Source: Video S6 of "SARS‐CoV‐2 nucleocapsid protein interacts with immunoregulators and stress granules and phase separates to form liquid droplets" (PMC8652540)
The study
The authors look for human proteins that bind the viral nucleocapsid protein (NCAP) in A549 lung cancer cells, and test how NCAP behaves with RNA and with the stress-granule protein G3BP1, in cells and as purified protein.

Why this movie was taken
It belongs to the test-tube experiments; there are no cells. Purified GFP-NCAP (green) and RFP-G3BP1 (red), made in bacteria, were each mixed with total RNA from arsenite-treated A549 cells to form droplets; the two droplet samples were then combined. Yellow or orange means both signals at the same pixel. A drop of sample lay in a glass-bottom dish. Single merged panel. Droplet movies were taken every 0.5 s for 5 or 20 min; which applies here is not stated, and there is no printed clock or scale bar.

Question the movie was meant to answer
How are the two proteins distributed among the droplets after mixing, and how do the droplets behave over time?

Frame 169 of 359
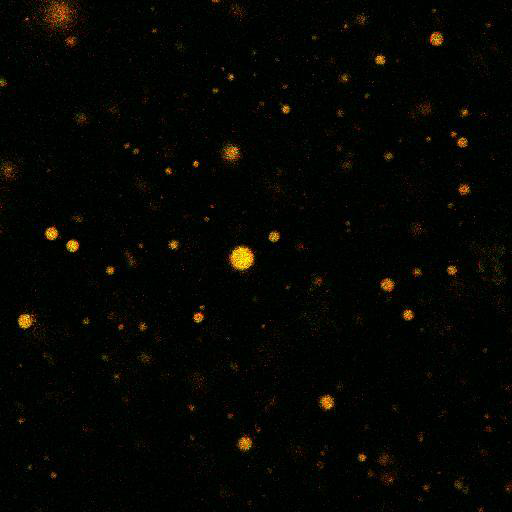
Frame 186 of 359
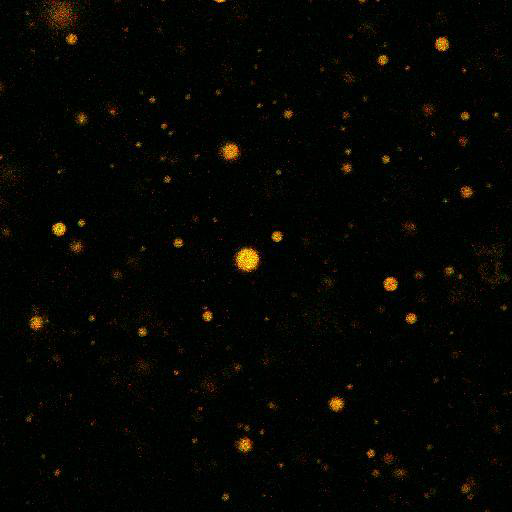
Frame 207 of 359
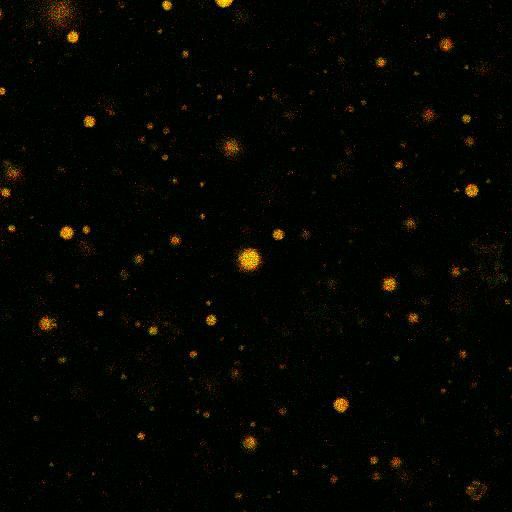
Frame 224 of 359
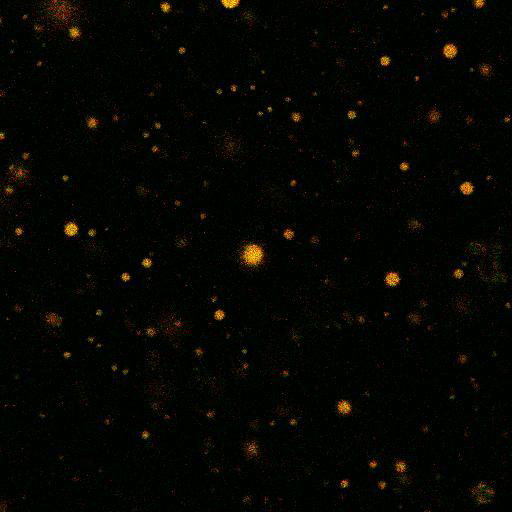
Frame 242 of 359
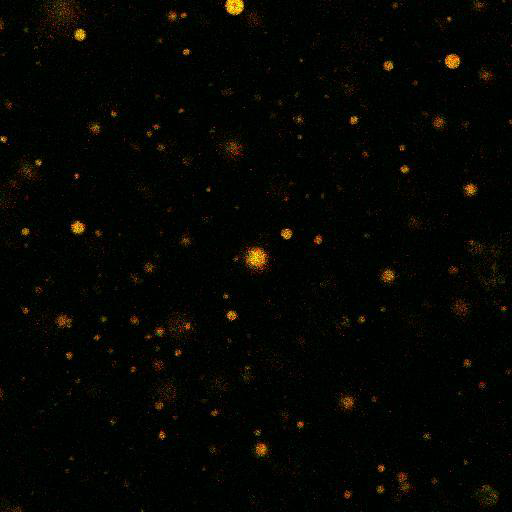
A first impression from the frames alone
Two droplets travel as a bounded pair for about 170 frames without fusing or parting. Seen in frames: the pair can be followed across nearly all sheet frames from 161 to 333. The companion stays on the same side while both shift by several droplet diameters. By eye, their centre-to-centre spacing varies between about one and two diameters of the larger member: close near 161-187, wider near 231-250, almost touching near 282-283, and wider again by 313-316. The relative displacement is small next to the shared travel, and the central droplet moves noticeably less. The notes covered only the failed fusion at 283-316, not this longer history. Established: independent Brownian particles carried by one flow should drift apart over time. Inference: an unlabelled or dim link, such as RNA strands or thin condensate, may hold them together, or a repulsive barrier may stop coalescence. Shared flow at nearby depths is the simplest alternative.

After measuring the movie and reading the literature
Two droplets stay neighbours; no bond shown
One pair of protein-RNA droplets stayed close for about 170 frames without merging, mostly as expected for unbound neighbours drifting in one flow, and a single pair is too little to tell whether a slack link also held them.

Droplets of viral nucleocapsid protein, G3BP1 and RNA drift through this field while jiggling by Brownian motion. The first reader picked out one clear droplet with a faint companion and suggested that something might hold them together. The tests that would settle this (depth, an RNA dye, RNase on such pairs, other close pairs followed as long) cannot be run from the film. No other close pair in the automatic tracks lasted 170 frames.

The pair is there. The companion was found in 173 of 173 frames from 161 to 333, going from about 11 px away to 22, back to 10, then to 19; the droplet is 9-10 px wide. At 188-200 the companion dims and takes its largest step, so a swap cannot be ruled out.

The shared journey needs no bond. The pair moved 49 px sideways and the droplets around it 50. Relative to each other the two spread almost linearly up to 40 frames, near the median of bright-and-faint close pairs. After subtracting local drift their motion correlates at 0.27 (0.06-0.45), ordinary beside 19 close pairs outside visible clusters (median 0.23). Truly attached lobes in the same movie give 0.63-0.77 in 6 cases, so contact adhesion would have been seen. Simulated free droplets stay this close in 18-48% of runs.

Several measurements go the other way. The spread falls after 60 frames; 0 of 57 comparison windows match that ratio and 1 of 57 has so low a spread at 100 frames, although those pairs were further apart and more sheared. Free simulations give the fall in 3-4% and the narrow bearing in 1.6-4.4%, or 12% with the pair's own step sizes. Excluding clusters, 9 of 19 close pairs stayed within 22.6 px for 61 frames, fewer than I first counted. The motion is larger along the joining line than across it, opposite to ordinary pair hydrodynamics; 3 of 57 close pairs do the same.

All these oddities were noticed in one chosen pair, and at long times one trajectory holds barely one independent sample. I think unbound neighbours are the best account (75%), with a slack link possible but unneeded. The hydrodynamic cause of the correlation is inference, with colloid precedent. Whether a barrier stopped merging is untested.

The passages read in the paper mention fusion and fission but no such pairs, and Figs 6 and 7 show no droplet dynamics.

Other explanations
Slack link (RNA strand or thin condensate), about 8%. Missing test: RNA dye, RNase on pairs. For: late fall in MSD, narrow bearing, low spread. Against: no bridge seen in 7-frame means; correlation ordinary for neighbours; a simple tether limits distance but does not explain the bearing or the larger motion along the line. A tether as long as 22 px would look almost like free motion (lag 40: 52 against 55 px2), so it is not excluded.
Contact adhesion, about 1%. Against: separation exceeds two diameters and the correlation lies below that of adherent lobes.
Barrier to coalescence: untested, separate question. For: they approach to about 9-10 px around 279-285 without merging. Against: contact is not shown because depth is unknown. A barrier alone would not keep droplets together.
Different depths in one flow: part of the best account, not testable. The two come into view together at about 156-162, which speaks for similar depth then.
Companion replaced by another droplet, about 10%, most likely at 188-200. Missing test: finer time steps.
Directional tracking or scan bias: 1636 other pairs show no general vertical excess (median variance ratio 1.01), and 8.3% match the pair's.
Optical ghost: rejected, the offset varies. The remainder, about 6%, is unknown.

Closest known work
Nearest: PMC3896385 (opened, passages): pairs of colloids near an interface show cross-correlated diffusion depending on separation. Same: neighbours' motion correlates. Differs: solid colloids. What is left as new is one trajectory with a narrow bearing and late fall in spread, which is not established as a phenomenon.
PMC7820290 (opened, passages): in-vitro N+RNA condensates are much more viscous than N condensates in cells. Same: N+RNA droplets. Differs: no pair tracking; that viscosity slows merging is my inference.
PMC11053090 (opened, passages): coacervates coalesce slowly by settling and Brownian motion, and high surface charge would hinder it somewhat. Differs: peptide coacervates, no bound pairs.
PMC11788481 (opened, passages): simulated condensates arrest before merging. Differs: theory.
PMC8316449 (not opened, abstract only): surfactant clients stabilise many droplets.
Six searches returned no report of a bounded non-contact pair of N or G3BP1 droplets.

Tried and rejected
Optical ghost: offset varies. Frozen frames: none. S4/S5 as repeats: same recording. Companion positions from 5-frame means lower the short-lag spread, so remeasured unsmoothed. The 24 of 37 count of lasting close pairs included clusters; replaced by 9 of 19. The 11 of 19 pairs within 23 px for 80 frames was not cluster-cleaned and is not used. General vertical bias: none in 1636 pairs. No close pair in the automatic tracks could be followed 170 frames (0 pairs), so a like-for-like long control failed; more distant pairs were used. S7/S8 linking discarded. A check failed and was redone as a check.

